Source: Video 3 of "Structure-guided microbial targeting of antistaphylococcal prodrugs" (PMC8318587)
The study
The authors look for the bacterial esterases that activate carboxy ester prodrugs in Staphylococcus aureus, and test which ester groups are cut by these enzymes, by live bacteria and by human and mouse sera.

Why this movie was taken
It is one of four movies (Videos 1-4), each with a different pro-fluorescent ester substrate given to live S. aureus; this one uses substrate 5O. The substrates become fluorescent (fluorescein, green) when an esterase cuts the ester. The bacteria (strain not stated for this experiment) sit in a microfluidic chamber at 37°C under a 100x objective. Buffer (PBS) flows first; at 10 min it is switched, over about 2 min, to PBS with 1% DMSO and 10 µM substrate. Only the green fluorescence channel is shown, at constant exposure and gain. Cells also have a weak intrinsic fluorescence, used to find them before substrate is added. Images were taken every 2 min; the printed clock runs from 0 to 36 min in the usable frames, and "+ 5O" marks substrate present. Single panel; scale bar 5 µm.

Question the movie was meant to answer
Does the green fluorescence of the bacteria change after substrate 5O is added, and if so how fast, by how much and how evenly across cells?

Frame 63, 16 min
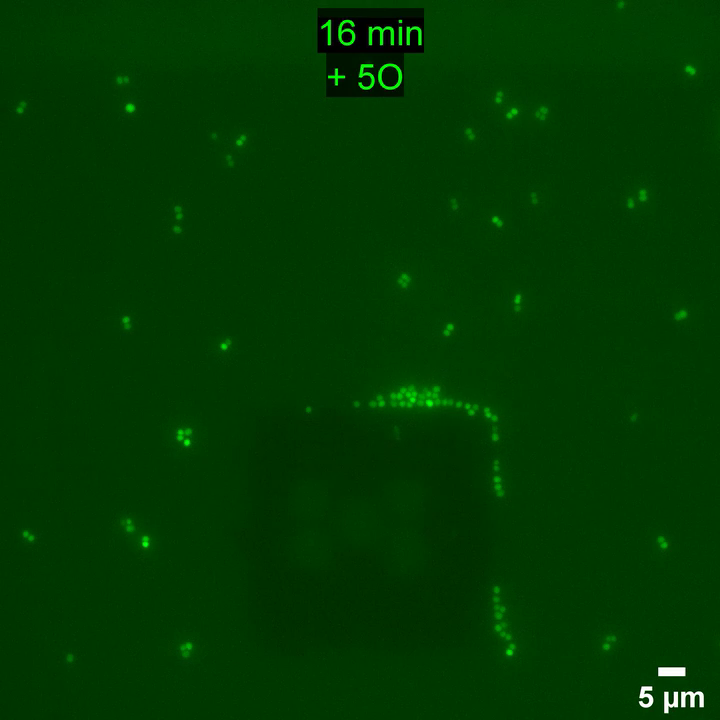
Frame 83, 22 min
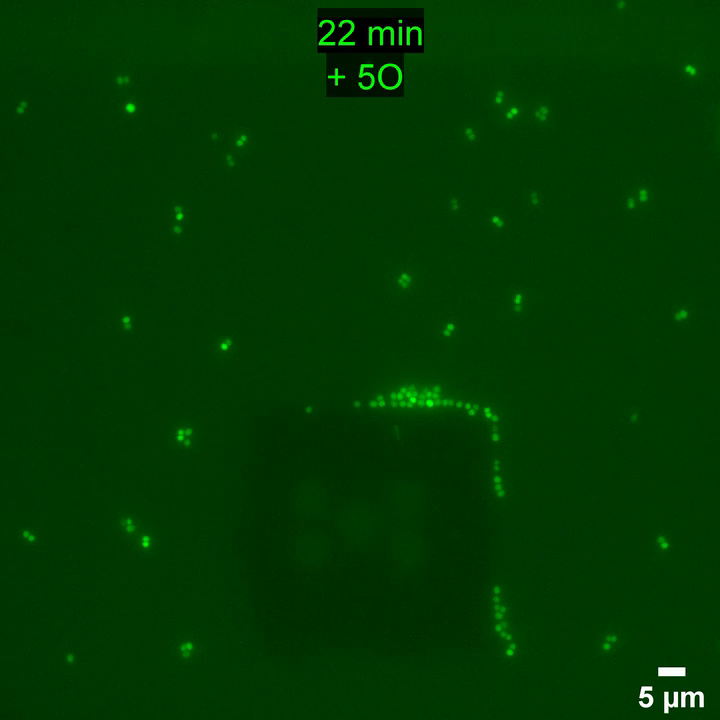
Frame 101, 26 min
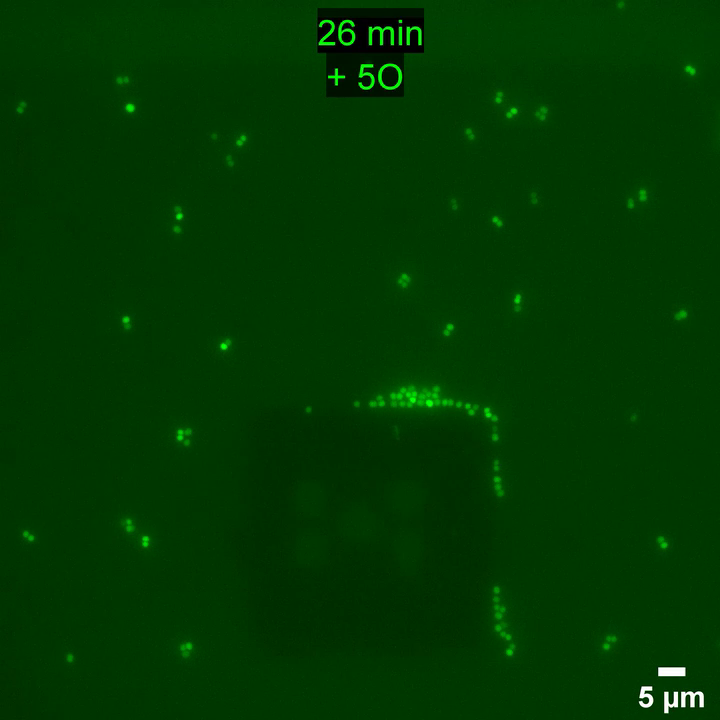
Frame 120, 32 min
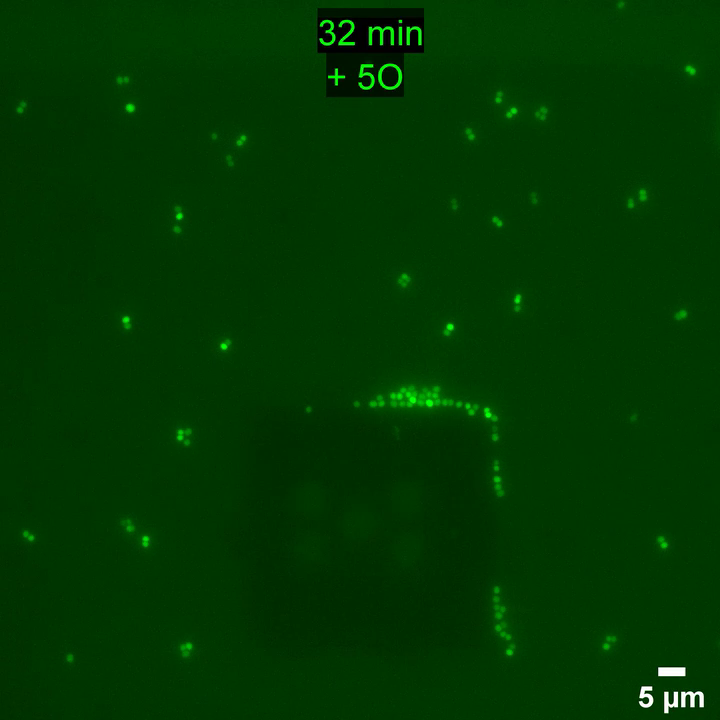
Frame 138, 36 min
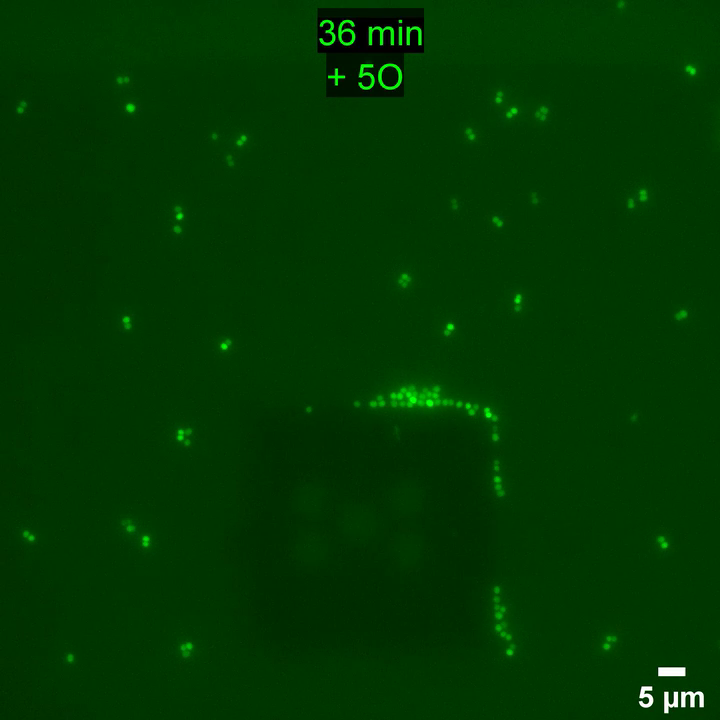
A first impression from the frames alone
Late, step-like brightening of single cocci well after the population has reached its plateau. Seen: the corner coccus becomes one of the brightest cells by 28 min, and one sister above the patch brightens between 28 and 30-32 min. Both largely keep the gain to 36 min, while most neighbours and the pair's other sister barely change. Known: brightness reflects uptake, ester cleavage, dye retention and internal pH. Inference: these cells changed state about 16-18 min after 5O arrived, for example by losing export activity, becoming more permeable to the ester, or becoming more alkaline. Substrate was probably still usable then, so the flat average need not mean cleavage has stopped. A gradual spread in esterase content alone would not predict an abrupt late rise.

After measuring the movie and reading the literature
A few single bacteria abruptly change dye brightness
After the average brightness of the bacteria had nearly levelled off, 7 of 92 cells jumped up by more than a fifth between two images taken 2 minutes apart, and some cells later faded, for a reason this movie cannot show.

The cause of these jumps cannot be tested here: no pump inhibitor, substrate washout, pH or potential readout, and no clean repeat in the 3 other movies opened. What can be said is what was seen.

Staphylococcus aureus given the ester 5O brightens and nearly levels off; 92% of the mean gain is in place by 24 min. After that, 7 of 92 measured cells, at 6 separate places, rise more than 20% between two consecutive 2-min images; 67 of 92 stay within 10% of the common trend. Both cells named by the first reader are among the seven. The corner coccus goes 136, 158, 214 at 24, 26 and 28 min and holds at 203-211. The upper sister of the pair goes 130, 150, 213, 235, 239 from 26 to 34 min and drops to 198, while its touching sister stays at 92-98 until 34 min. Interval noise is 5%. Width and position of these spots are stable, and their pixels were refreshed at each time point. Display clipping makes the final heights uncertain.

Several results limit the claim. Only 4 of 92 cells clearly prefer a step to a smooth curve. The corner cell was already rising. Brightness rank is mostly kept (rho 0.85). One falling cell that I first counted, (521,129), changes width and position and is dropped. In the left pair both members rise together.

Six other cells rise and fall by more than 20%, though only two of these combine an abrupt late rise with a fall. The clearest, (442,187) early and (468,496) late, return to a low level with stable spot shape. A signal that only accumulates cannot do this. I infer that brightness is a running balance of ester entry, cleavage and dye loss, and that a few cells shift it. Altered export or leak is my first guess (about 0.4). Entry, pH, and small tilt or focus changes remain. pH alone is a poor fit for the 1.84-fold rise, given fluorescein's pKa near 6.4 (established knowledge).

The paper calls activation 'remarkably homogenous' and does not discuss excursions, but Figure 3 draws faint traces with a few, including a spike at about 16 min. The nearest known result is single-cell brightness change from the balance of cleavage and efflux in Corynebacterium (PMC4625966); S. aureus variants in drug uptake are also known (PMC9173744). What is left as new is small: minutes-scale, sometimes reversible changes in a few S. aureus cells, in one movie. Fast raw imaging with 5O washout, pump inhibition and a pH readout would decide it.

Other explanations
1. More ester entry (permeability): fits the sustained corner rise; does not explain returns. About 0.2. Untested.
2. Internal pH: with pKa about 6.4 (established knowledge), pH 7 to fully alkaline gives about 1.25x. The sister's 1.84x needs a start near or below 6.5. It could explain the weaker events, including returns. About 0.12. Untested.
3. More esterase: slow, does not reverse. About 0.03.
4. Focus or cell tilt: for the two named cells width and centre are stable and touching cells are flat; but (521,129) shows that such changes do occur in this movie. About 0.12 as a general cause.
5. Codec lag: cores of the two named cells had 0-16% unchanged pixels through 30 min, so not frozen; it could still sharpen a ramp. The right-edge cell had 38% unchanged pixels at 24-26 min, before its pulse. About 0.08.
6. Lamp or substrate pulse: most cells and the field median do not move. Clustering in time gives p = 0.12 with a 12% threshold; 6 of the 7 cells in a check rise at 26-28 or 28-30 min only, per traces in checks (all 7 do if the sister is counted at 28-30), so a weak shared trigger is not excluded. Kept inside the other figures.
7. Lysis: could explain falls only. About 0.05.

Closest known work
Nearest: PMC4625966 (opened): calcein-AM in Corynebacterium glutamicum; brightness is a balance of cleavage and energy-dependent efflux, and some single non-growing cells rise or 'alternate' against siblings. Same: Gram-positive, ester dye, single-cell changes. Left as new: species, a prodrug-like ester, and changes within 2-6 min at a near-plateau; I read passages, not its videos.
PMC9173744 (opened): S. aureus variants with delayed or reduced uptake of a fluorescent antibiotic. Differs: delayed or low accumulation, not a second rise after a plateau.
PMC8406135 (opened): efflux-dependent all-or-none states in E. coli with protonophores.
PMC3075257 (opened): fluorescein exported by E. coli pumps.
PMC11199691 (opened): pH heterogeneity in Listeria innocua after nisin.

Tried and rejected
Rejected for the two named cells: drift (<=0.2 px), focus, frozen blocks, neighbour spill. Dropped from my first version: (521,129) as a real fall, because its width and centre are unstable, and 'independent of the sister', because the left pair rises together. Not established: field-wide synchrony (p = 0.12). Against a widespread effect: rank at 14 min predicts rank at 36 min (rho 0.85). Video 2 jumps not used as a repeat. Raw 16-bit and phase images not available.

